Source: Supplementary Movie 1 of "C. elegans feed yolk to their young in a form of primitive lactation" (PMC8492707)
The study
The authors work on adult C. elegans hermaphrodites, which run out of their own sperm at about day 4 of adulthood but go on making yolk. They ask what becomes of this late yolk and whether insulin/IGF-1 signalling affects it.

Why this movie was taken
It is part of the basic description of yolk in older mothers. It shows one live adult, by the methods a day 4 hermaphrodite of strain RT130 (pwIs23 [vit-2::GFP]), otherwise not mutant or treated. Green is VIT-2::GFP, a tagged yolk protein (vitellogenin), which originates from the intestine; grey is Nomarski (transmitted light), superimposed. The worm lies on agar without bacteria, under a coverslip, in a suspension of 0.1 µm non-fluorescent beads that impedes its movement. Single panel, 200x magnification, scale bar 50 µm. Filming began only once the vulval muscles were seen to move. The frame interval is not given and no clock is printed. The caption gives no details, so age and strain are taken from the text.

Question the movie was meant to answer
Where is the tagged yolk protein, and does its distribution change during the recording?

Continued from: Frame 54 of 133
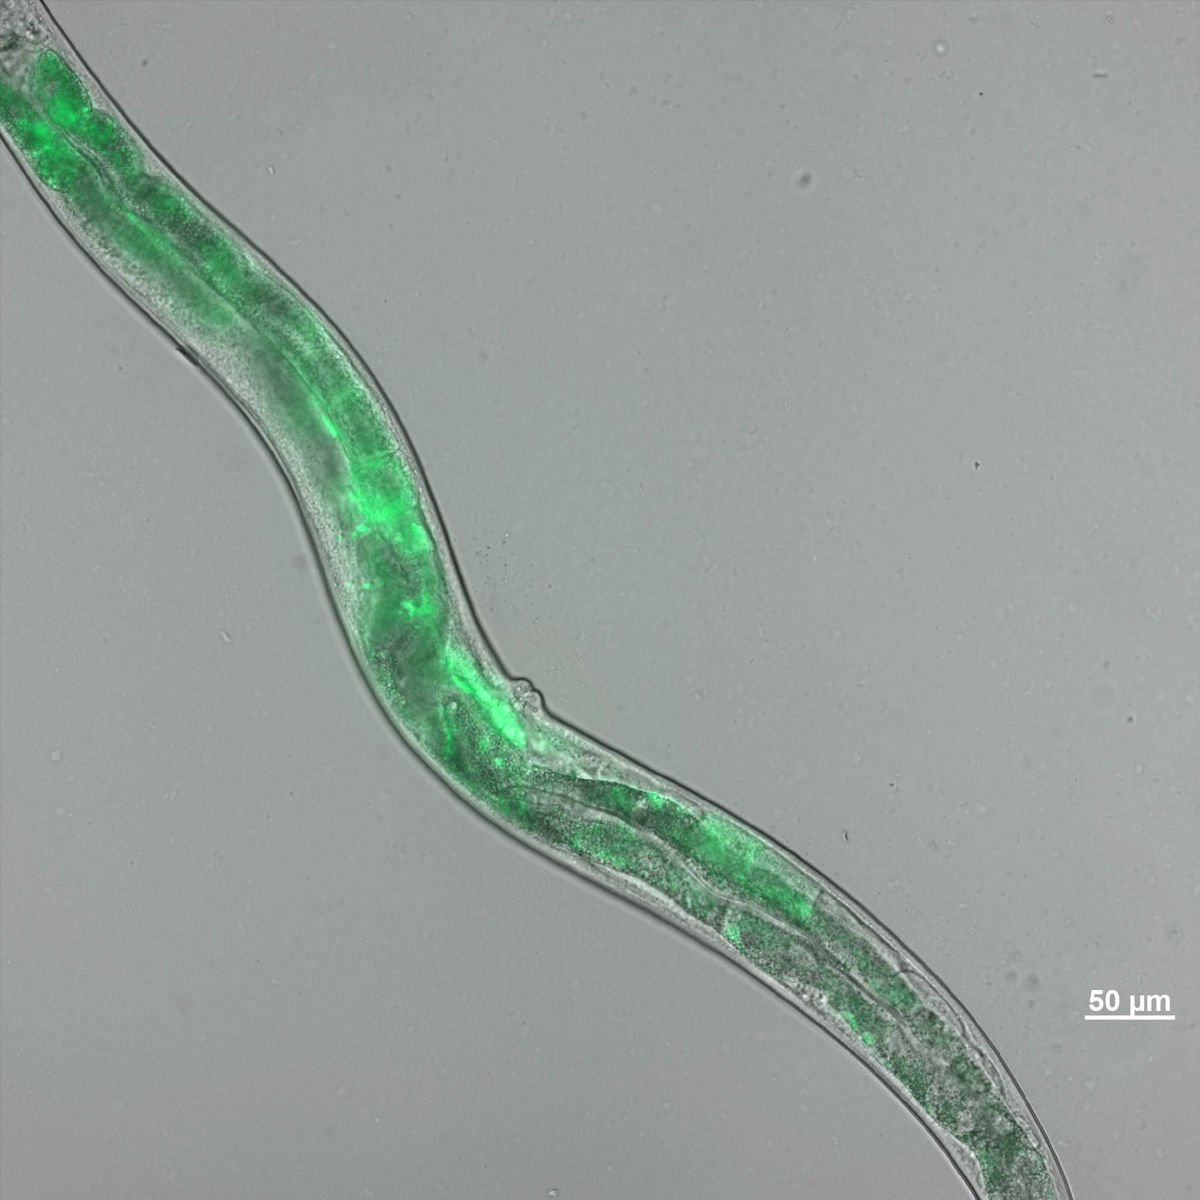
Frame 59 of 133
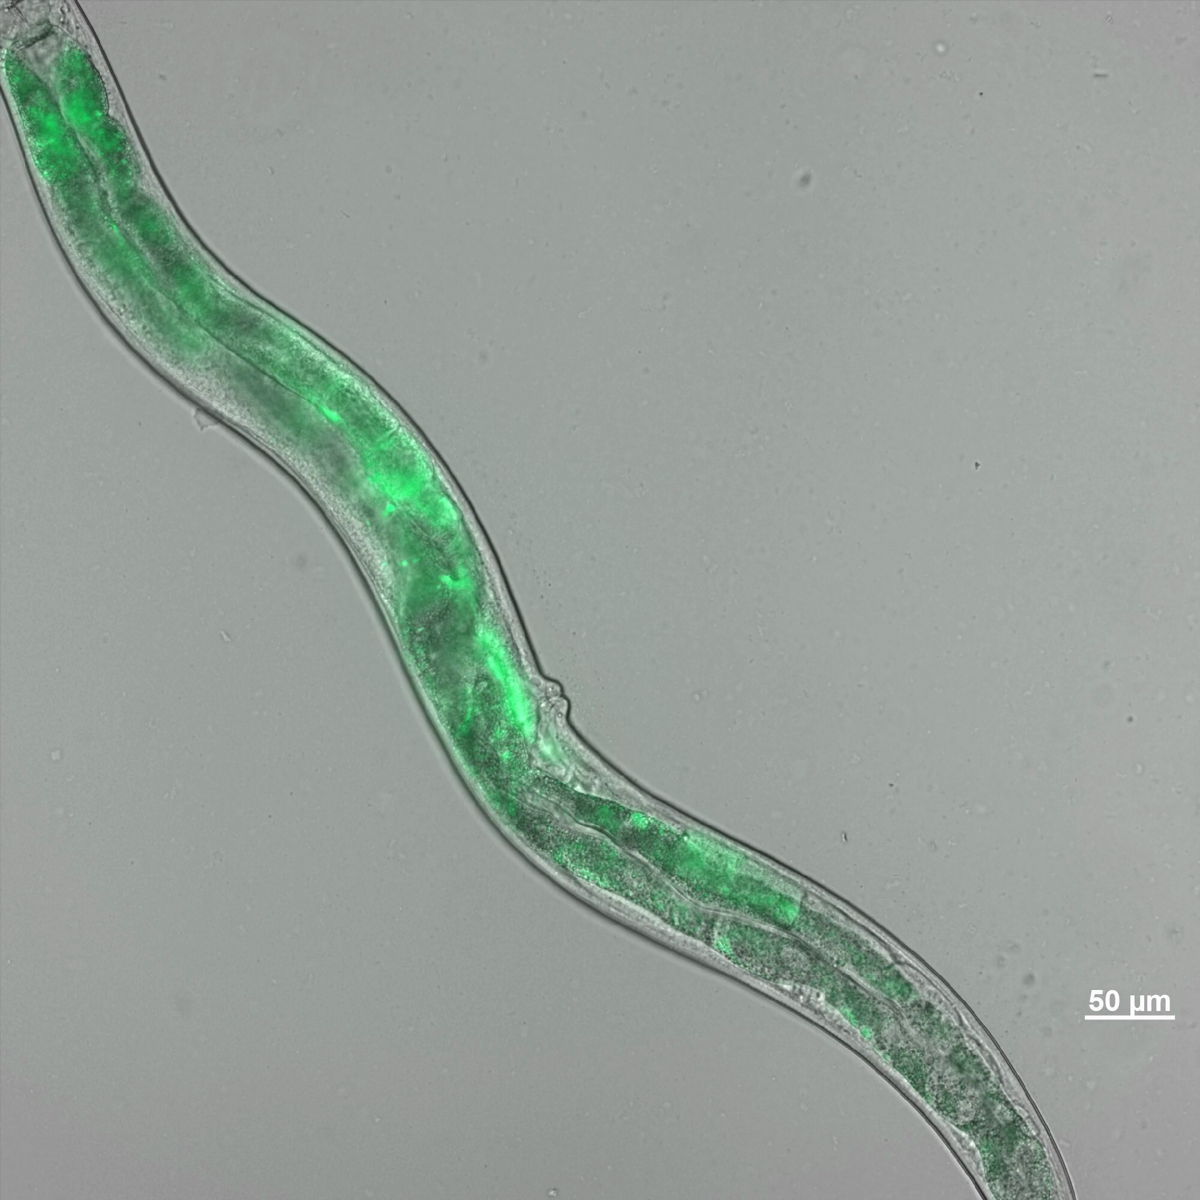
The worm is holding its yolk while body-wall muscles carry the spent bend past the vulva and start another at the front. The ventral concavity behind the pharynx deepens steadily, the ventral bulge shifts back through the anterior midbody, and the sharp bend at the vulva opens as its concavity moves just behind it. Local ventral muscles are probably relaxing, easing any squeeze on the uterus. The vulval lips stay closed and no VIT-2::GFP appears outside.

The elongated pool straightens with the body and remains bright. Its front is still narrow, but less sharply divided, again fitting soft yolk moulded by its surroundings. A faint labelled area just behind the vulva is slightly clearer, perhaps yolk in the posterior uterus, although tilt could reveal it without any transfer.

Farther forward, the gut-side streak stays about 13 µm long instead of rounding up as it did after the first wave. Its shape therefore does not simply follow the bend. The bright patches behind it keep their order, so no yolk transport is visible.

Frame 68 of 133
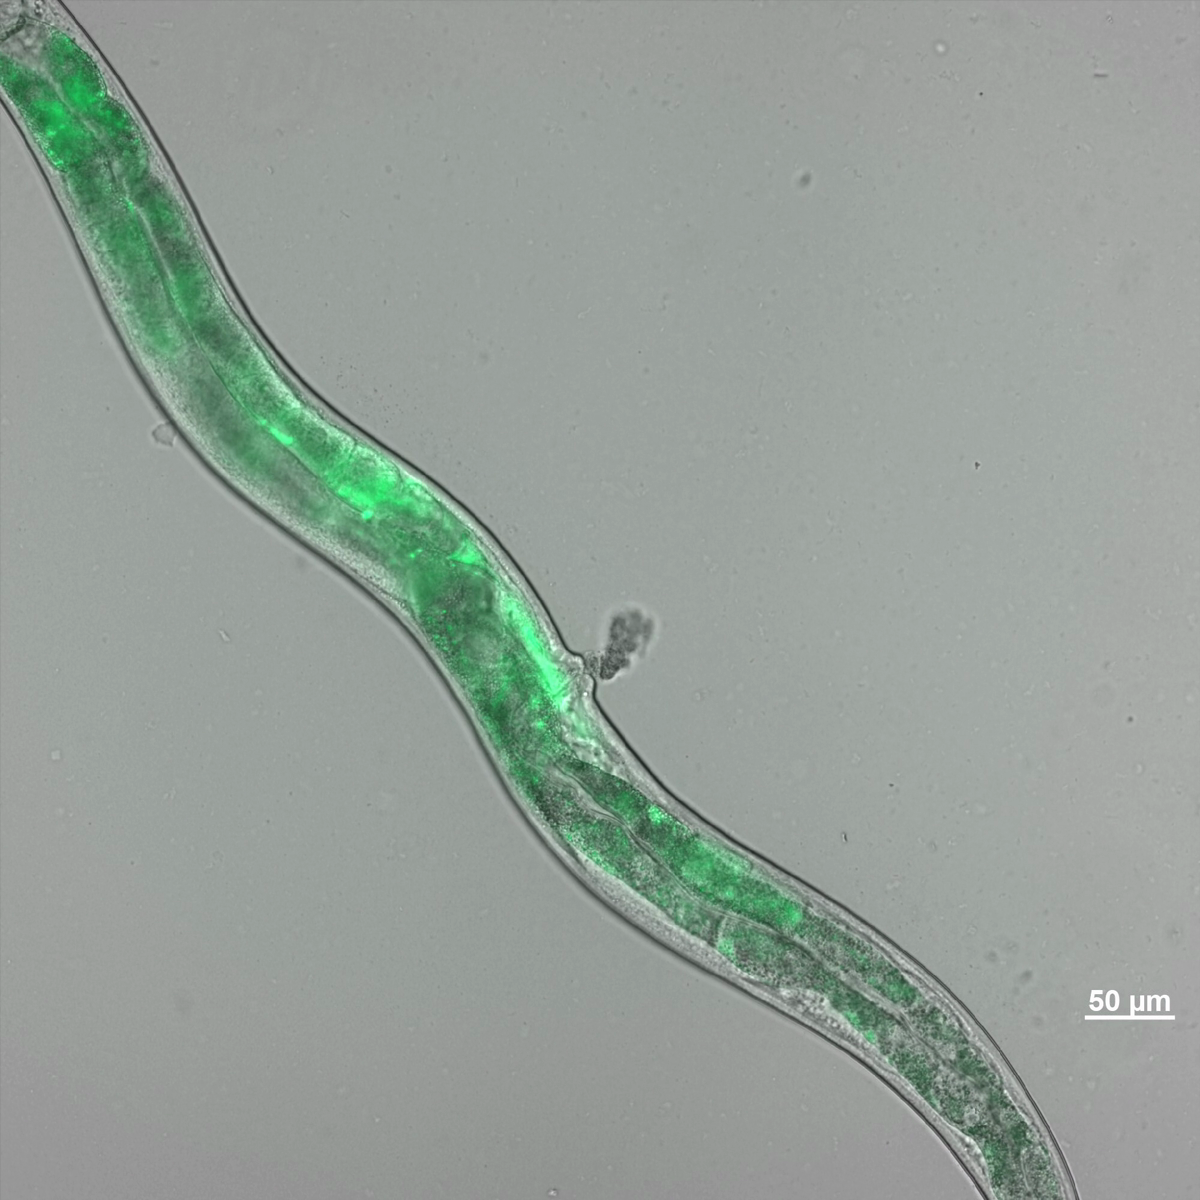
The worm has expelled material through the vulva a third time. The lips stay shut through most of the interval, then, in the last frame step, a dense granular plume about 45 µm long stands out from them, still joined at its base, with no egg outline. The plume shows almost no VIT-2::GFP yet. The first puff also gained its signal a frame later, so fluorescence may simply be captured before transmitted light; unlabelled uterine contents are the alternative.

The body wave moved only gradually, and this time the ventral side bulges just ahead of the vulva, with a concavity behind it. That differs from both earlier releases and weakens my link with the ventral bend arriving from the front. Sudden contraction of egg-laying muscles, perhaps with uterine muscles, is the more likely driver.

In the same step, the internal pool becomes thinner and finely striped toward the vulva, as if squeezed, yet most of its signal remains. The patches farther forward keep their order, without visible flow into it.

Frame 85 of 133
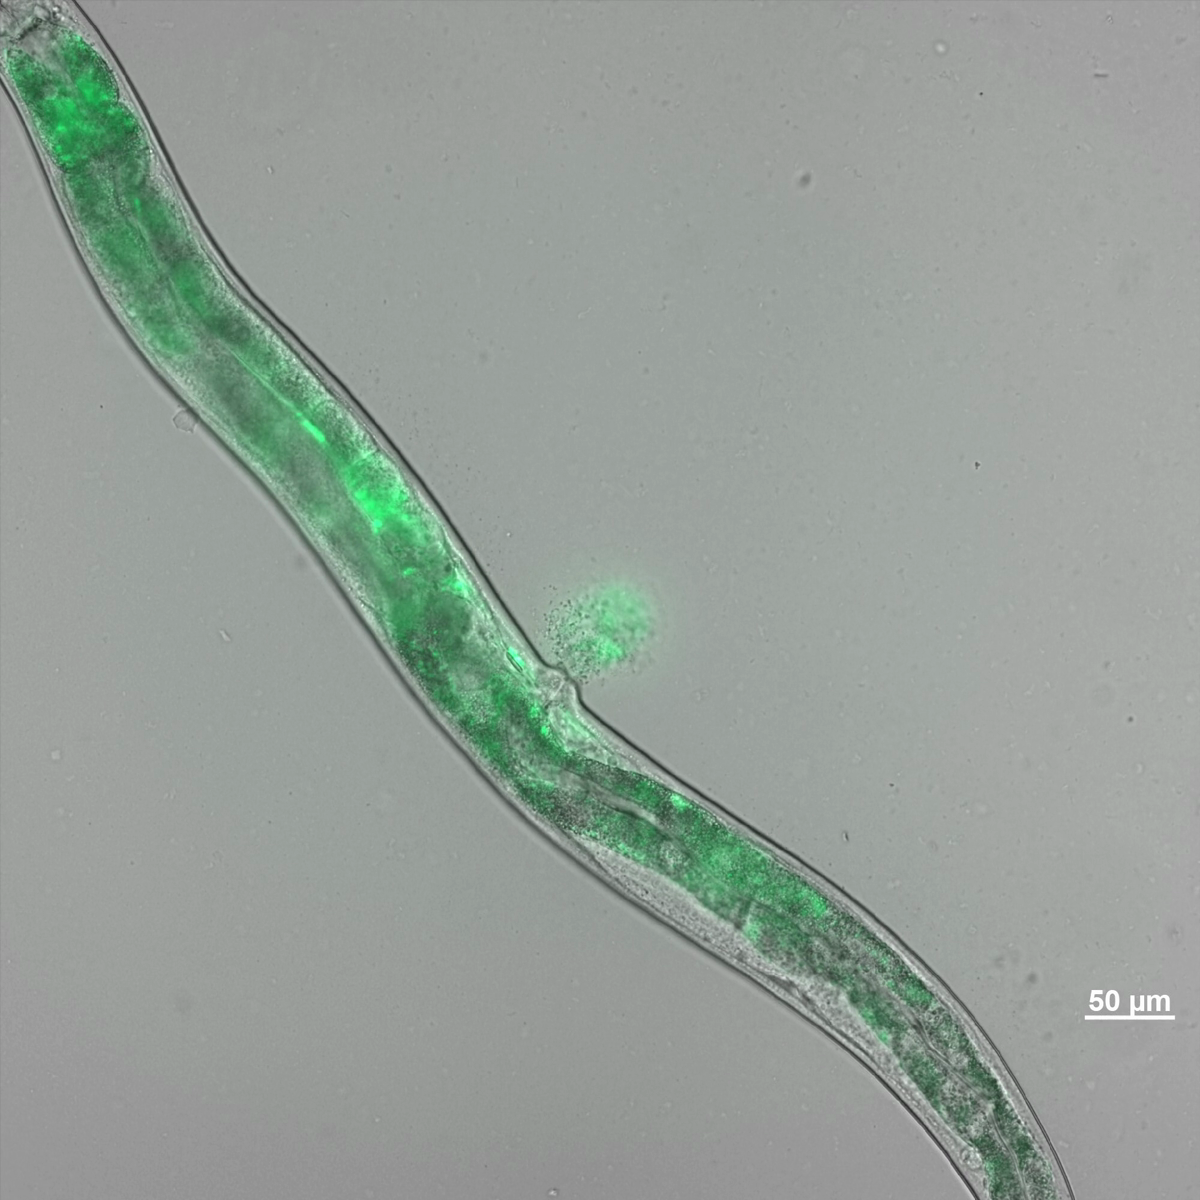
The worm is emptying most of the yolk stored beside its vulva, in two separate pushes. The plume that looked unlabelled is now strongly VIT-2::GFP-positive, and at the same step the internal pool shortens and loses roughly two-thirds of its bright area while the body hardly moves. Tilt therefore explains little of this first loss. Delayed fluorescence, not unlabelled contents, best explains the earlier dark plume. The matched loss and gain strongly support the uterus as the pool's location.

The cloud then spreads while the reduced pool holds its size, so the passage has probably closed. Later, a new dark granular lobe appears at the lips; by the next view the cloud has gained about a third more label and the pool has shrunk again, soon leaving a thin sliver. Egg-laying muscles have thus probably contracted at least twice in a burst, with no egg visible.

The body wave nearly stalls until after this second push, so a travelling bend is not required. In egg-laying worms, VC motor neurons slow locomotion while vulval muscles contract [PMC5142809], and the same brake may act here. The yolk patches farther forward persist, without visibly refilling the pool.

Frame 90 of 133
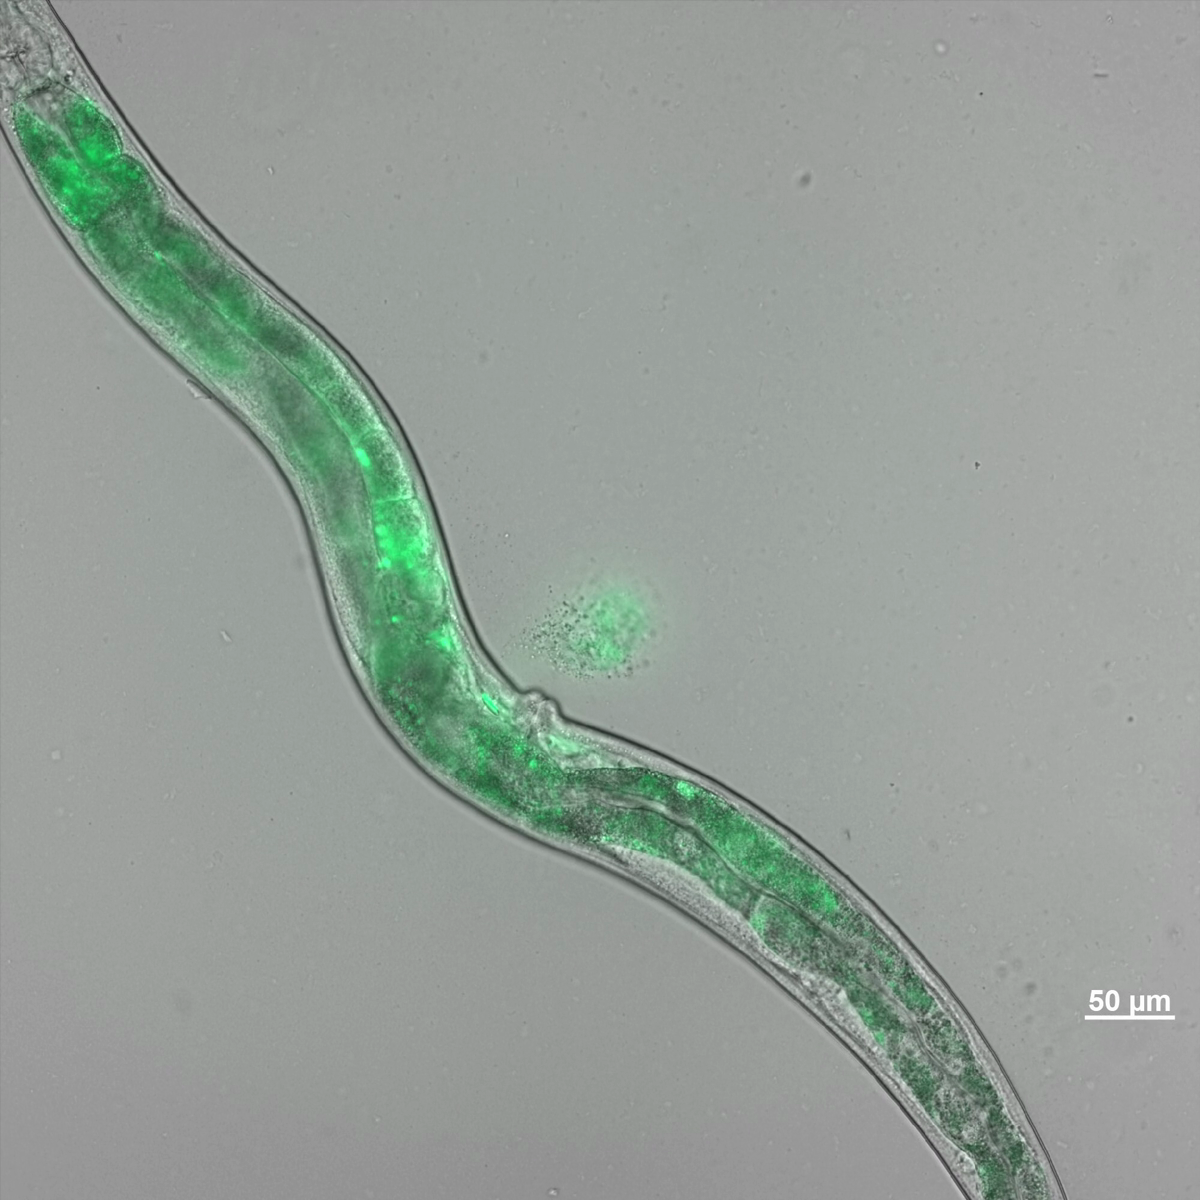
The burst of yolk release has paused, and the worm seems to be drawing back from what it expelled. The front half slides tailward while the rear barely moves, and the ventral concavity at the vulva deepens and shifts slightly ahead of it. Bends moving toward the head along the body suggest a brief reversal, probably from body-wall muscles changing wave direction, though a short shift cannot establish it.

The VIT-2::GFP cloud is now detached and much more persistent than the first two, fitting its larger amount. It loosens slowly, and dark granules spread toward the retreating vulva, perhaps drawn by fluid movement. These granules carry little label even though the cloud hardly moves, so capture delay does not easily explain the mismatch; some may be other uterine material.

The residual sliver beside the vulva persists without visible refilling. The deepening bend produces no new discharge, again suggesting bending alone is insufficient. Farther forward, the gut-side streak shortens and small droplets become clearer, probably through reshaping or tilt.

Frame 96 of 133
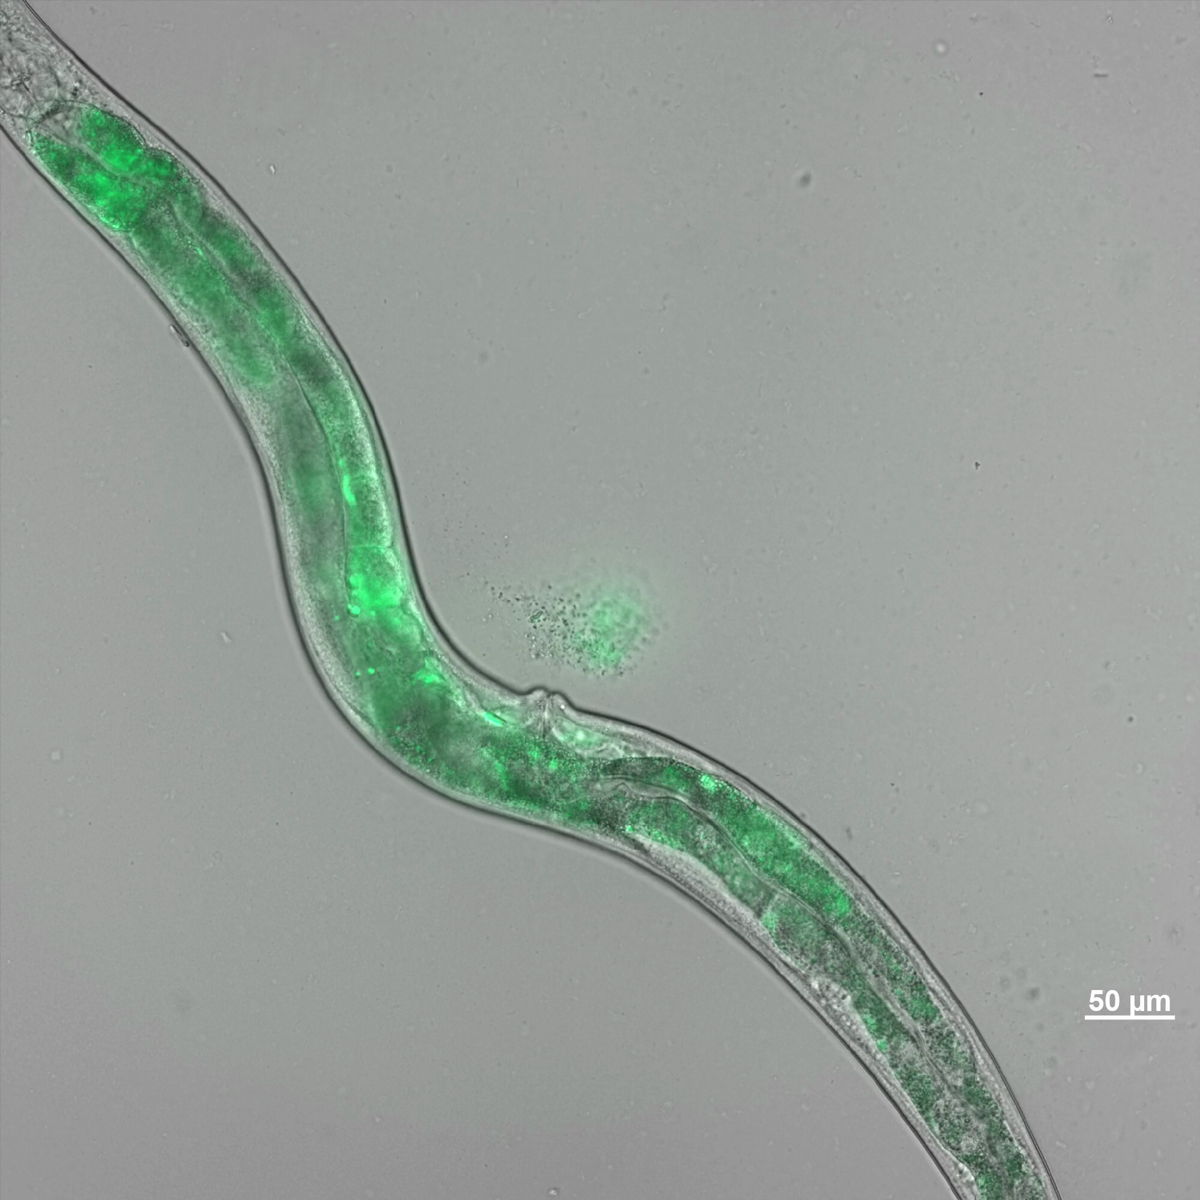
The worm is continuing its brief reversal without releasing more yolk. The region behind the pharynx slides tailward and its shallow ventral concavity smooths out, while the bend ahead of the vulva deepens and spreads slightly headward. Body-wall muscles are therefore probably still passing bends from rear to front, which strengthens the reversal reading. The vulva stays nearly in place with its lips closed, and a deep ventral bend beside it again produces no discharge.

The expelled VIT-2::GFP becomes fainter and more diffuse, while dark, weakly labelled granules spread farther into the space left by the retreating body wall. Their direction suits fluid drawn in by the moving worm, so they need not be fresh uterine contents.

Inside, the thin uterine remnant shows no refilling. Farther forward, the compact spot lengthens along the gut, and the rounded compartment behind it keeps its front boundary and edge droplets. These yolk-bearing structures move tailward together, indicating deformation and carriage with the tissue, without visible transfer into the uterus.

